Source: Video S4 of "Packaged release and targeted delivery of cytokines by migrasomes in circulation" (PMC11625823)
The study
The authors ask how cells release cytokines such as TNF-α and IL-6, and whether migrasomes (large vesicles that form on the retraction fibres of migrating cells) have a part in it. They use mouse monocytes, live mice and cultured cell lines.

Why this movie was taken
It follows a tagged cytokine in live cultured cells with and without GLPG0187, a compound the authors use to inhibit cell migration. The cells are L929 stably expressing TNF-α-BFP. Left column: control; right column: 10 μM GLPG0187. Top row: TNF-α-BFP alone (shown in yellow). Bottom row: TNF-α-BFP (yellow) merged with WGA (cyan), a lectin stain that marks cell membranes. Confocal time-lapse, one frame every 15 min; the printed clock (HH:MM) runs from 00:00 to 06:15. Scale bar 20 μm. The methods say cells for long time-lapses were grown on fibronectin-coated dishes for 4–6 h before imaging.

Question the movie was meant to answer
How is the TNF-α-BFP signal distributed in the cell over time, and does this differ between control and GLPG0187-treated cells?

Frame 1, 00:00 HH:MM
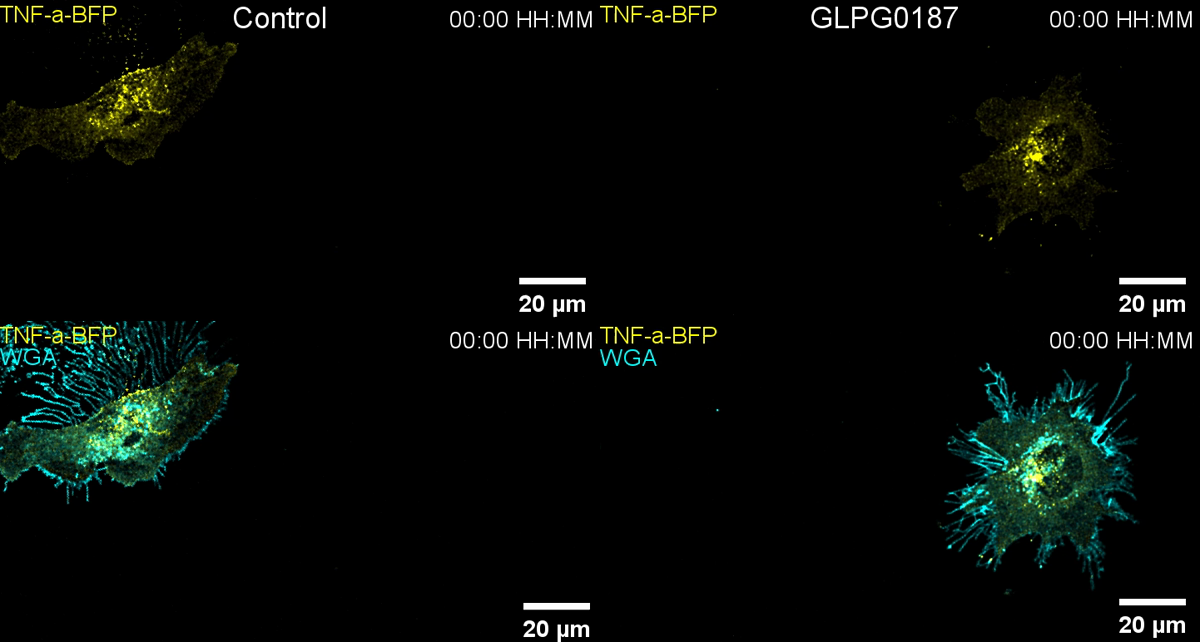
These L929 fibroblasts make TNF-α-BFP, which should follow the route known for TNF-α: a transmembrane precursor enters the ER, passes through the Golgi and is carried in vesicles to the surface, where a protease can shed it. A migrating fibroblast grips fibronectin through integrins, and as its rear retracts it leaves membrane tethers, the retraction fibres, on which migrasomes can swell. GLPG0187 is known as an integrin antagonist, so the experiment asks whether blocking migration changes where the cytokine carriers go.

The control cell is already polarised and has evidently been moving: WGA labels a dense comb of long fibres along one side, while the opposite margin bears only short ones, suggesting that this is the front. TNF-α-BFP puncta crowd around the nucleus and reach the rear margin, and a few lie out among the fibres, so some cytokine has probably already been left behind.

The treated cell is spread radially, with fibres around its whole edge and no clear front or rear. These could come from local edge withdrawal without net movement. Its TNF-α-BFP is concentrated in a cluster beside the nucleus, probably Golgi or endosomes, with only a few puncta at the periphery. One frame cannot yet show transport in either cell.

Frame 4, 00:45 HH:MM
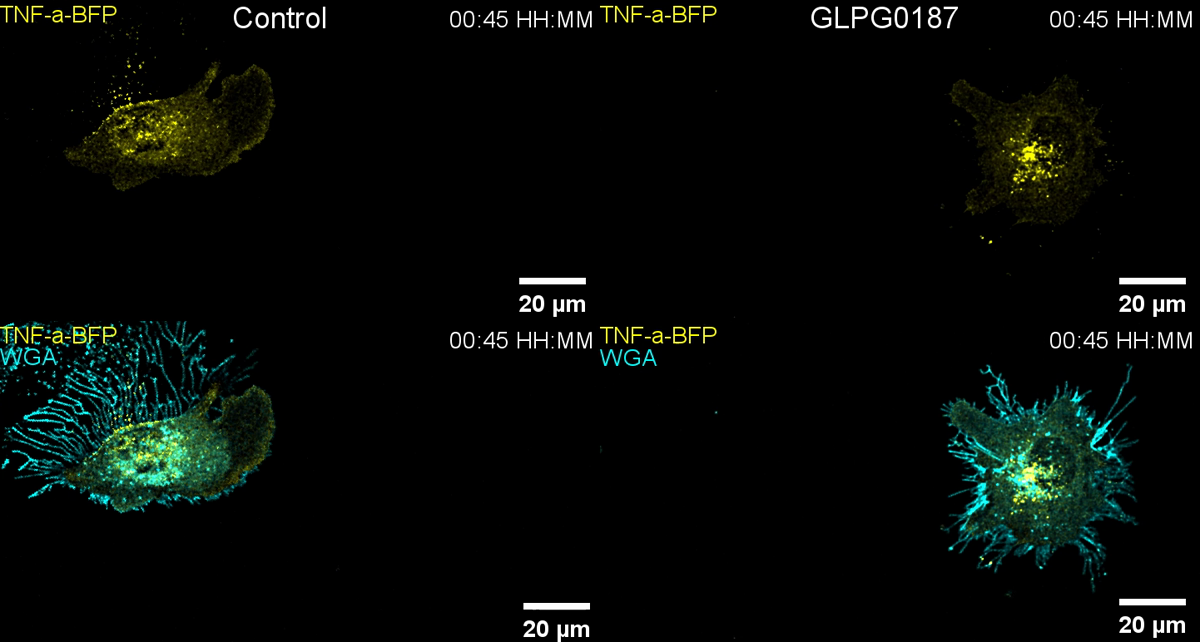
The control cell is migrating away from its comb of fibres and leaving TNF-α-BFP behind, which supports the earlier front-rear assignment. It withdraws its left arm, then its thin upper arm by 00:45, while a broad lamella spreads at the right end, so the front is turning that way. Such spreading is probably actin-driven, with contraction pulling in the old arms. TNF-α-BFP lines the retracting rear margin, and its trail of puncta now extends across the newly exposed fibres up to that margin. Cytokine carriers probably gather at the rear and enter the tethers as the membrane pulls back, though frames 15 min apart cannot show entry or distinguish migrasomes from other vesicles.

The treated cell stays in place. It extends and withdraws small lobes, but its TNF-α-BFP remains beside the nucleus, in a somewhat broader cluster, and the few puncta outside its edge persist without an obvious new trail. Vesicles may still move internally, but no retreating rear carries them onto new fibres.

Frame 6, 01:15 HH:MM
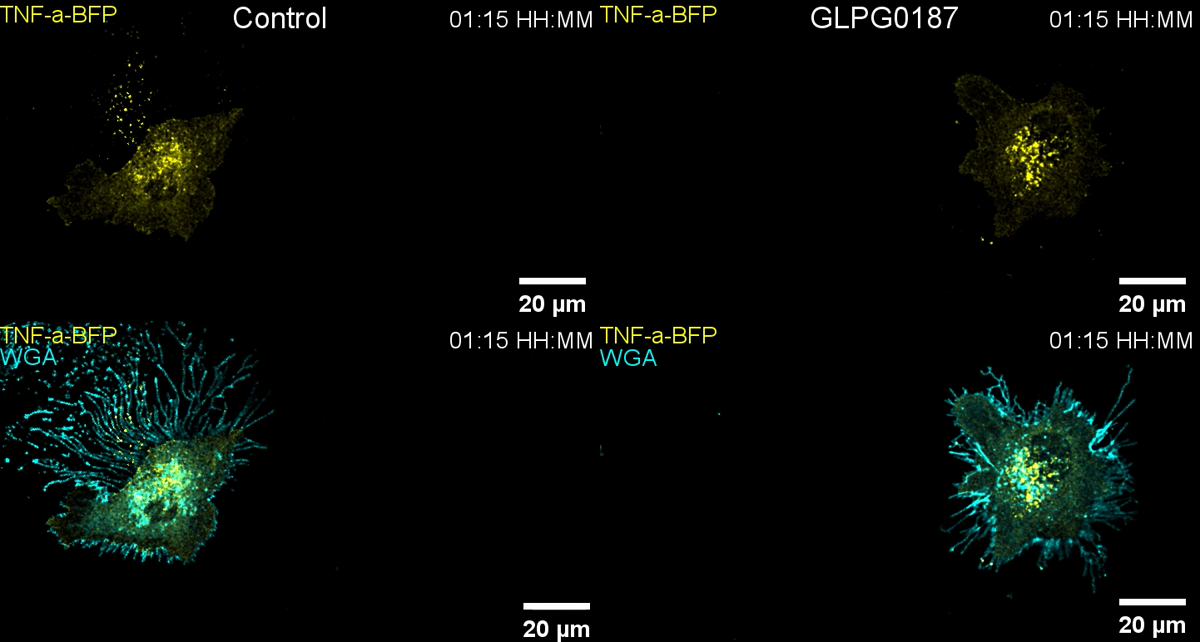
The control cell has repolarised while continuing to leave cytokine behind. Its right lamella collapsed by 01:00 as a new one spread from the lower margin, then broadened by 01:15. The turn toward the right that I inferred earlier was therefore short-lived; the front now faces away from the fibre comb. As the body advances, the rear pulls off the TNF-α-BFP puncta that lined it: most now sit beyond the margin along the fibres, and that margin is less densely lined. This favours cytokine handed over from the rear edge rather than old debris. The collapsed lamella also left fibres, but almost none carry TNF-α-BFP, so retraction alone seems insufficient; carriers probably must already be near the withdrawing edge. The remaining perinuclear pool lies mostly behind the nucleus, on the rear side.

The treated cell still reshapes its lobes without moving away. Its perinuclear cluster loosens into more distinct puncta, but no new trail appears, so intracellular rearrangement continues without visible deposition.

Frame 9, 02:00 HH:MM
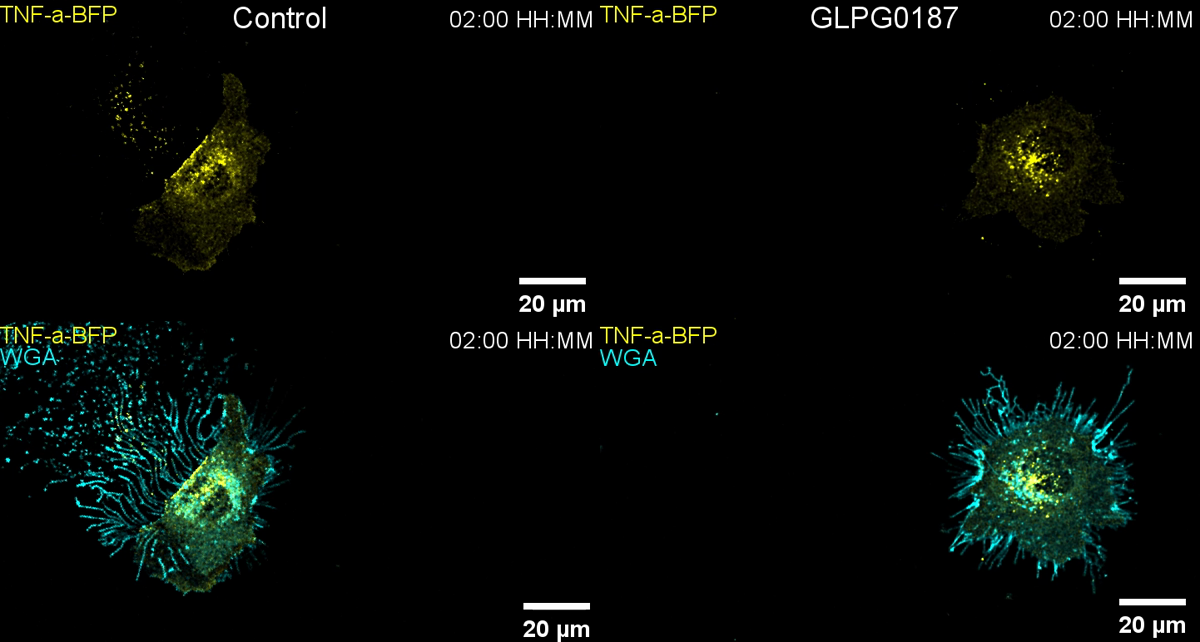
The control cell keeps one rear while its fronts compete. The lower lamella that I took as the new front collapsed by 01:30, as another spread from the upper right end; by 02:00 that one has shrunk to a thin arm and a lamella is opening at the lower end. Meanwhile the rear facing the comb keeps withdrawing, and the nucleus has moved about 15 μm away. TNF-α-BFP again lines this rear edge as a sharp row by 02:00, so carriers are probably resupplied from the perinuclear pool. The earlier trail stays in place but already dims by about a quarter, and only a few puncta dot the newly exposed fibres, suggesting that deposition comes in bouts. Older fibres break into rows of WGA spots, which could leave migrasomes or fibre fragments detached from the cell.

The treated cell extends a broad lobe at 01:45 and withdraws it by 02:00, with little net displacement, and its internal TNF-α-BFP regathers beside the nucleus. It also seems to take cytokine back. Two bright TNF-α-BFP puncta have sat on its WGA-labelled fibres since the start; one shifts toward the cell by 01:30, lies under a spreading edge at 01:45 and is gone once that edge withdraws, probably reabsorbed with its fibre.

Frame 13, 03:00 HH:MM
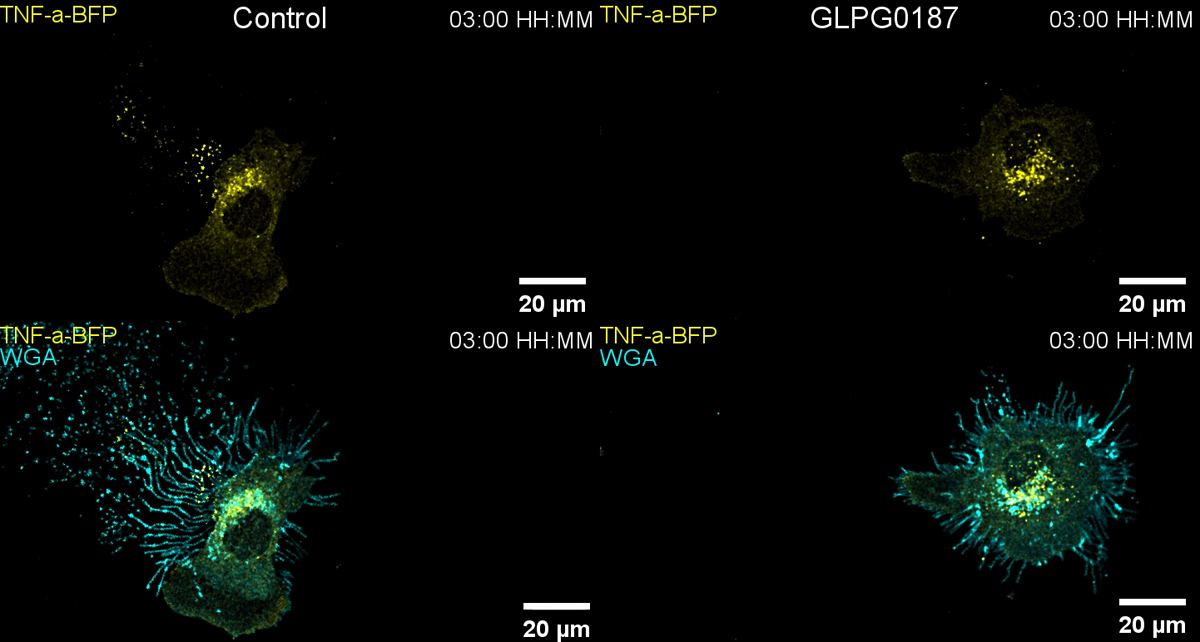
The control cell completes a second bout of cytokine deposition. TNF-α-BFP that lined the rear at 02:00 begins to sit just outside the margin by 02:30, and by 03:00 forms a compact patch on the fibres, close to where that margin had been. A sparse stretch separates it from the older trail, which strengthens the idea of bouts: carriers probably accumulate at the rear, then stay on the tethers as the edge withdraws. The patch faces the perinuclear pool, whereas neighbouring fibres farther along the comb carry almost none, so nearness to that pool probably determines which fibres are loaded. The older trail meanwhile fades in place: by 03:00 about two thirds of its puncta have less than half their 01:15 brightness, while a few are little changed, so they lose cytokine signal at unequal rates. The upper right lamella peaks at 02:30 and shrinks, a broad lower lamella takes over, and the nucleus advances roughly 15 μm.

The treated cell pushes out a narrow arm by 03:00, so it can still protrude, but its body does not follow. Its TNF-α-BFP shifts to one side of the nucleus without entering the arm in quantity or forming a trail.

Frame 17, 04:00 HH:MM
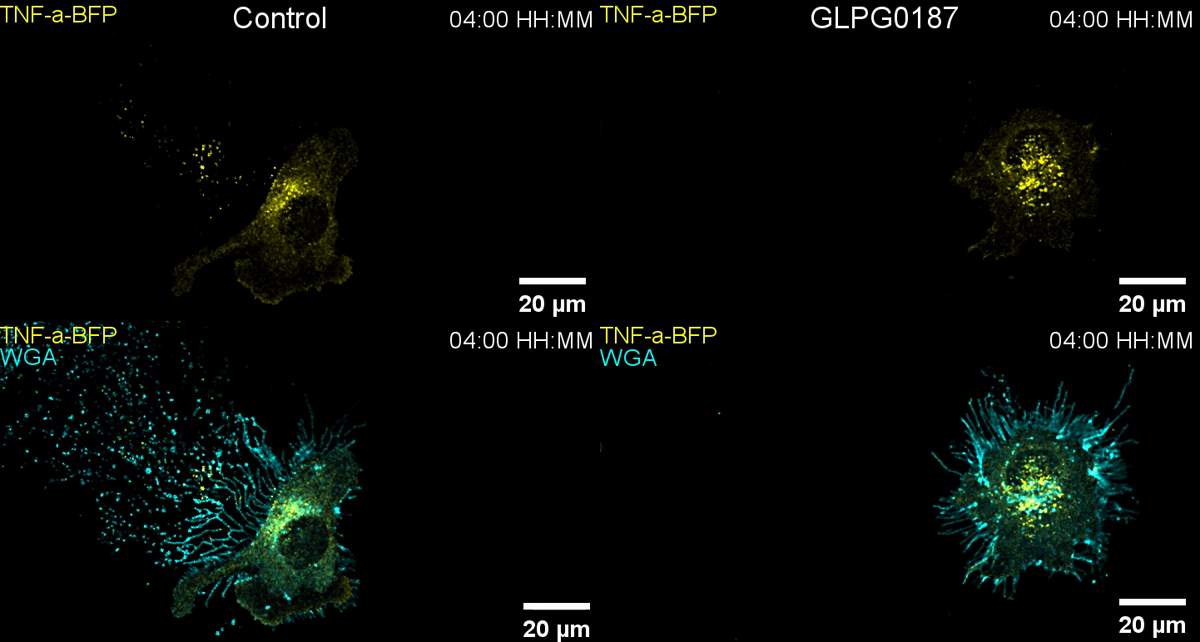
The control cell keeps advancing, its nucleus moving about 15 μm farther from the fibre comb, but this stretch of migration leaves little cytokine. TNF-α-BFP lines the rear at 03:15, yet only scattered puncta remain on the newly exposed fibres, while the patch deposited earlier stays fixed. By 04:00 puncta again line the rear beside the perinuclear pool. A loaded edge therefore does not always give a dense deposit; perhaps some carriers travel inward with the edge. The oldest trail keeps fading, which could mean release, degradation or bleaching. Lamellae still compete: the lower one collapses by 03:15, the upper right one peaks at 03:30, and a lower one returns by 04:00. A thin arm stretching back beside the comb holds mostly diffuse TNF-α-BFP.

The treated cell withdraws its arm by 03:15, leaving WGA-labelled fibres virtually free of TNF-α-BFP, and its carriers stay around the nucleus, away from the retracting edge. The last bright punctum on its fibres, steady for over three hours, draws toward the cell as a lobe spreads over it at 03:30 and is gone by 03:45, probably reabsorbed. That it never dimmed while the control trail faded makes bleaching a weaker explanation, if both fields received equal light.

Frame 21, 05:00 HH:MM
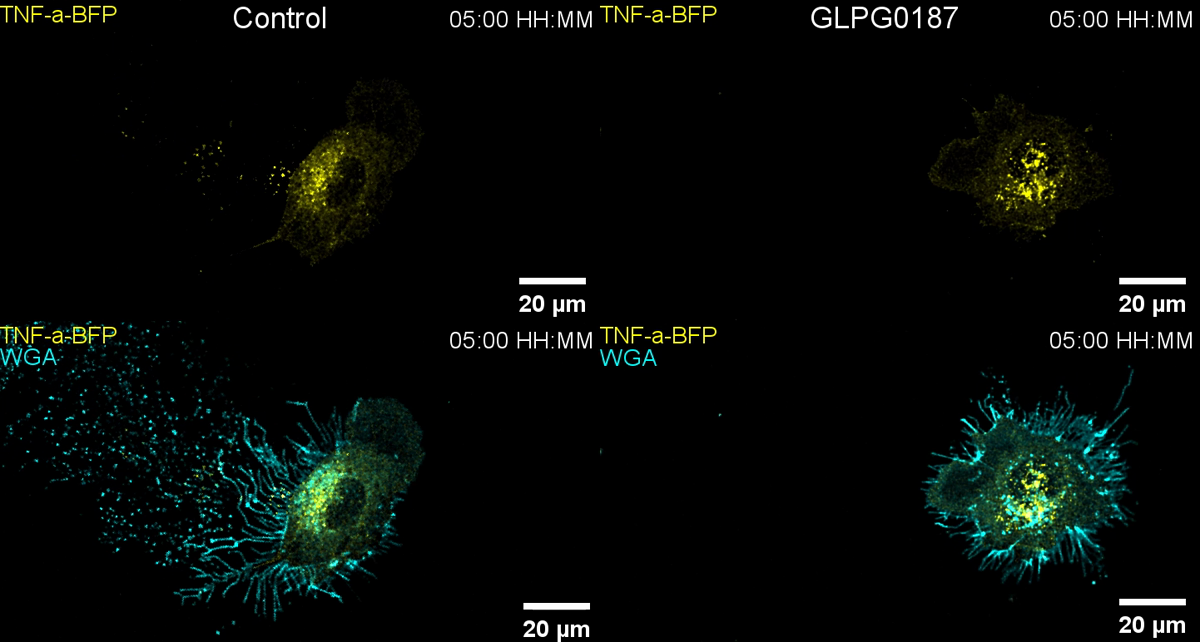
The control cell delivers a third bout of cytokine to its retraction fibres. TNF-α-BFP puncta line the rear at 04:15, begin to sit just outside it by 04:30, and form a compact group on the fibres by 05:00, roughly where the margin had been, while the nucleus advances about 17 μm. This cargo probably stayed anchored on the tethers as the edge withdrew. The thin arm provides an internal comparison: it shrinks to a short spike and leaves many fibres almost free of puncta, again suggesting that carriers must already be near a retracting edge. The lower lamella opens only briefly at 04:45 before the upper right front returns. The previous patch holds its place but dims, perhaps through release or degradation; bleaching remains possible because the cell can replenish its own pool.

The treated cell shuffles lobes and opens a broad one by 05:00, but its body stays put. Its TNF-α-BFP spreads partly around the nucleus without leaving a trail, so protrusive activity alone does not export it.

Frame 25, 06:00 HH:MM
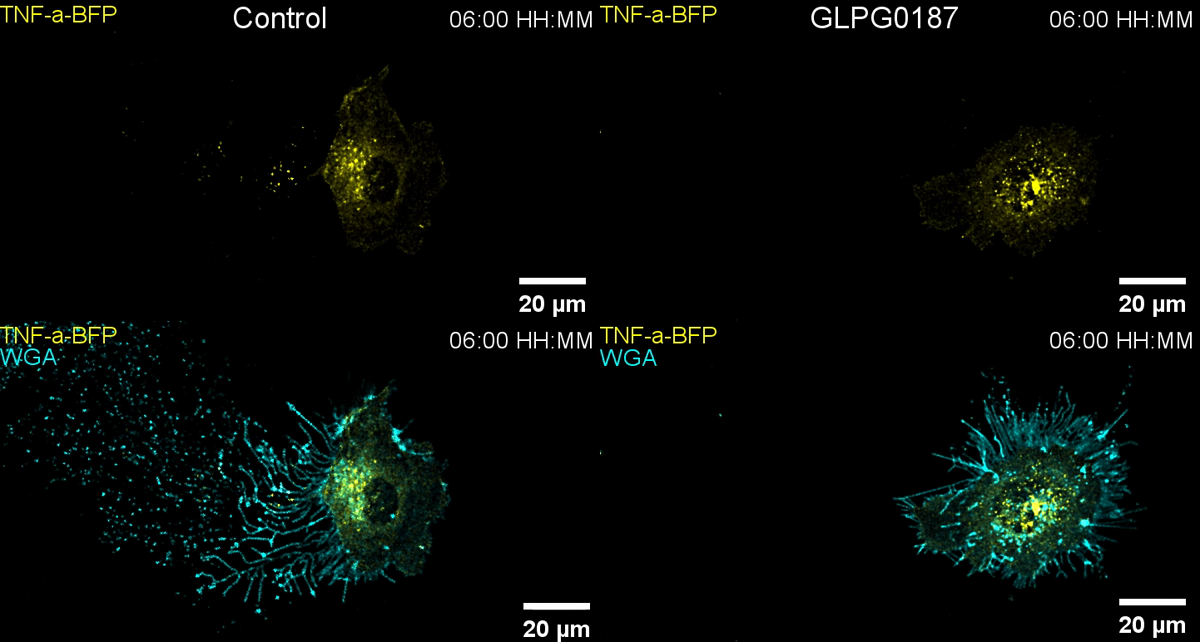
The control cell moves off its third cytokine deposit, which stays on the fibres while the nucleus and rear advance roughly 11 μm. Few TNF-α-BFP puncta mark the new gap, so this is another sparse stretch between bouts. The rear tapers to a point among the tethers facing that deposit, probably under tension from fibres still attached there, and the perinuclear pool behind it remains stocked. The upper lamella collapses by 05:15, a lower one opens by 05:30, the upper returns at 05:45, and by 06:00 spreading shifts to the side opposite the comb.

The second deposit loses more puncta while the third stays brighter. Within the second deposit, one punctum nearly vanishes while another about 4 μm away, equally bright at 04:45, hardly changes. Simple bleaching should not be so selective. Some WGA spots keep their signal as TNF-α-BFP falls and others dim too, so cargo loss and loss of the whole vesicle may both occur.

The treated cell opens and withdraws a lobe on one side, then extends another opposite it. Its body now creeps about 6 μm away from one margin, exposing WGA-labelled fibres nearly free of cytokine. TNF-α-BFP forms a tight clump plus puncta scattered through the cytoplasm, mostly away from that withdrawing margin, so even a short directed retraction leaves no trail when carriers are not at the edge.

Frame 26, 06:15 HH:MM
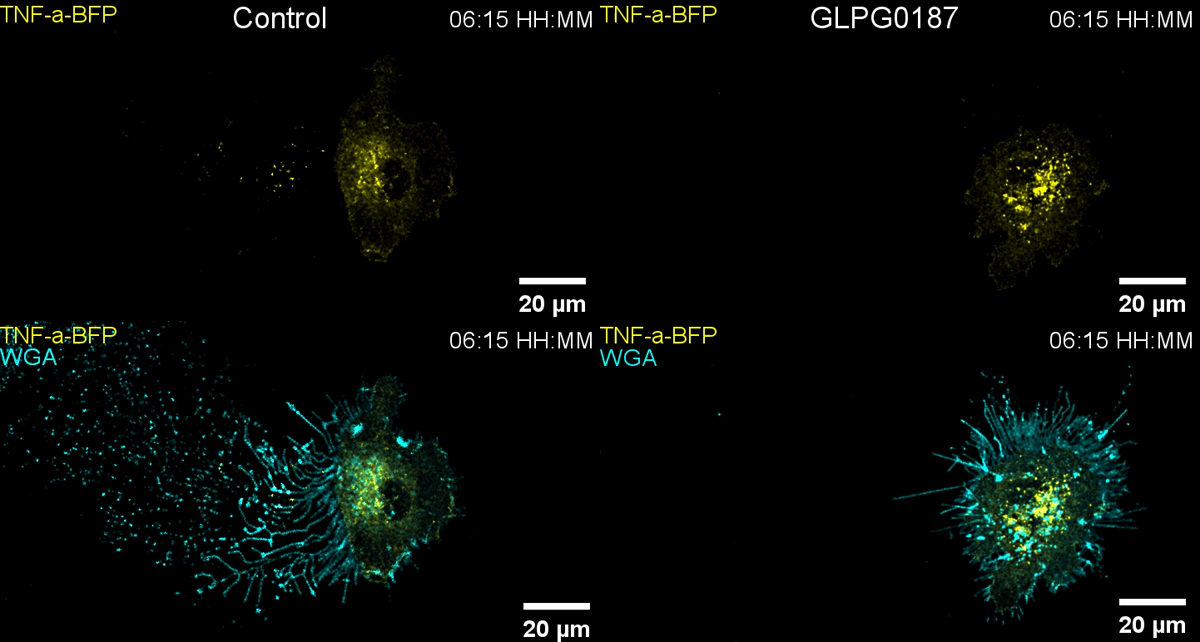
The control cell pulls in its tapered rear and advances about 5 µm, judging by its nucleus. The pointed margin becomes nearly straight, as expected if fibres had held it under tension and then yielded. It leaves only isolated TNF-α-BFP puncta in the new gap, while the third deposit stays fixed and the perinuclear pool remains behind the nucleus. The upper end narrows to a lobe and exposes fibres almost without cytokine, again suggesting that carriers must be near a withdrawing edge. A few puncta also line the front and lower margins, so carriers are not confined to the rear.

The treated cell withdraws its side lobe, leaving bare fibres, and extends another below. Its TNF-α-BFP clump loosens into several perinuclear clusters without a trail. It ends about 12 µm from where it began, against about 80 µm for the control.

Over six hours, cytokine left behind tracks retraction of an edge that carriers have reached, not fibre formation alone. With one cell per condition, and WGA labelling all fibre membrane rather than migrasomes alone, this fits migrasome-linked release but cannot prove it.

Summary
TNF-α-BFP is made in the fibroblast and held in a perinuclear pool, probably Golgi and endosomes, which supplies puncta to the cell edge. The control cell moves its nucleus about 80 µm in 06:15, away from a comb of WGA-labelled retraction fibres. Its rear stays on the comb side while lamellae compete elsewhere. Puncta line the rear and remain on the fibres as it withdraws, giving a trail by 01:15 and compact deposits by 03:00 and 05:00, separated by sparse stretches. Deposits hold their position; older ones fade as the fibres around them break into WGA spots.

The GLPG0187-treated cell stays spread and extends and withdraws lobes, including an arm at 03:00, but its body drifts only about 12 µm, much of it after 05:00. Its TNF-α-BFP gradually spreads around the nucleus, and its fibres remain almost free of cytokine. Two bright puncta present on its fibres at the start disappear, by 02:00 and 03:45, after its own edge spreads over them, so it probably takes some back. Migration therefore appears to bring two things together: carriers near the rear, and a sustained rear retraction that leaves them outside.

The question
In the control, TNF-α-BFP is perinuclear, biased toward the rear, and also left as puncta on retraction fibres behind the cell (01:15, 03:00, 05:00). In the treated cell it stays mostly around the nucleus, with no growing trail (same frames and 06:15). The movie answers the distribution question clearly for these two cells, but only partly as a treatment effect, since there is one cell per condition and they already differ at 00:00. A companion movie of IL-6-GFP cells shows the same contrast, again with one cell each. This movie does not show that the puncta are in migrasomes, that soluble TNF-α is secreted, or that the drug acts only through migration: GLPG0187 binds α5β1 as well as αv integrins (PMC4381510), and α5 is itself needed for migrasome formation on fibronectin in another cell line (PMC5674152).

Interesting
Deposition comes in bouts and favours fibres facing the perinuclear pool; fibres left by lamellae, by the thin arm and by the treated cell's late retreat are nearly bare. Carrier supply may therefore limit loading. Moderately sure, from few cells. Faster imaging with Golgi and migrasome (TSPAN4) markers, or repositioning the pool by disrupting microtubules, would test it.

Deposited TNF-α-BFP fades faster than WGA, which also declines: over half of the first trail's tracked puncta fall below half brightness within 75 min of 01:15. Uniform bleaching is a poor explanation, since neighbouring puncta fade unequally and a punctum on the treated cell's fibres stays steady for over three hours. In a companion movie of a purified migrasome, TNF-α signal falls by half in about 45 min while WGA does not. Cargo may be shed, leaked or degraded separately from membrane; the cause here remains uncertain. Bleaching controls, z-stacks, a protease inhibitor and a second tag on the other end of TNF-α would help.

The treated cell keeps its adhesion, protrusions and fibres despite an integrin antagonist. The drug may impair stable polarity or traction more than attachment, perhaps because block is incomplete or other receptors remain engaged. This is tentative without its pre-drug behaviour. Imaging before and after addition and washout, with adhesion markers and traction measurements, would test it.

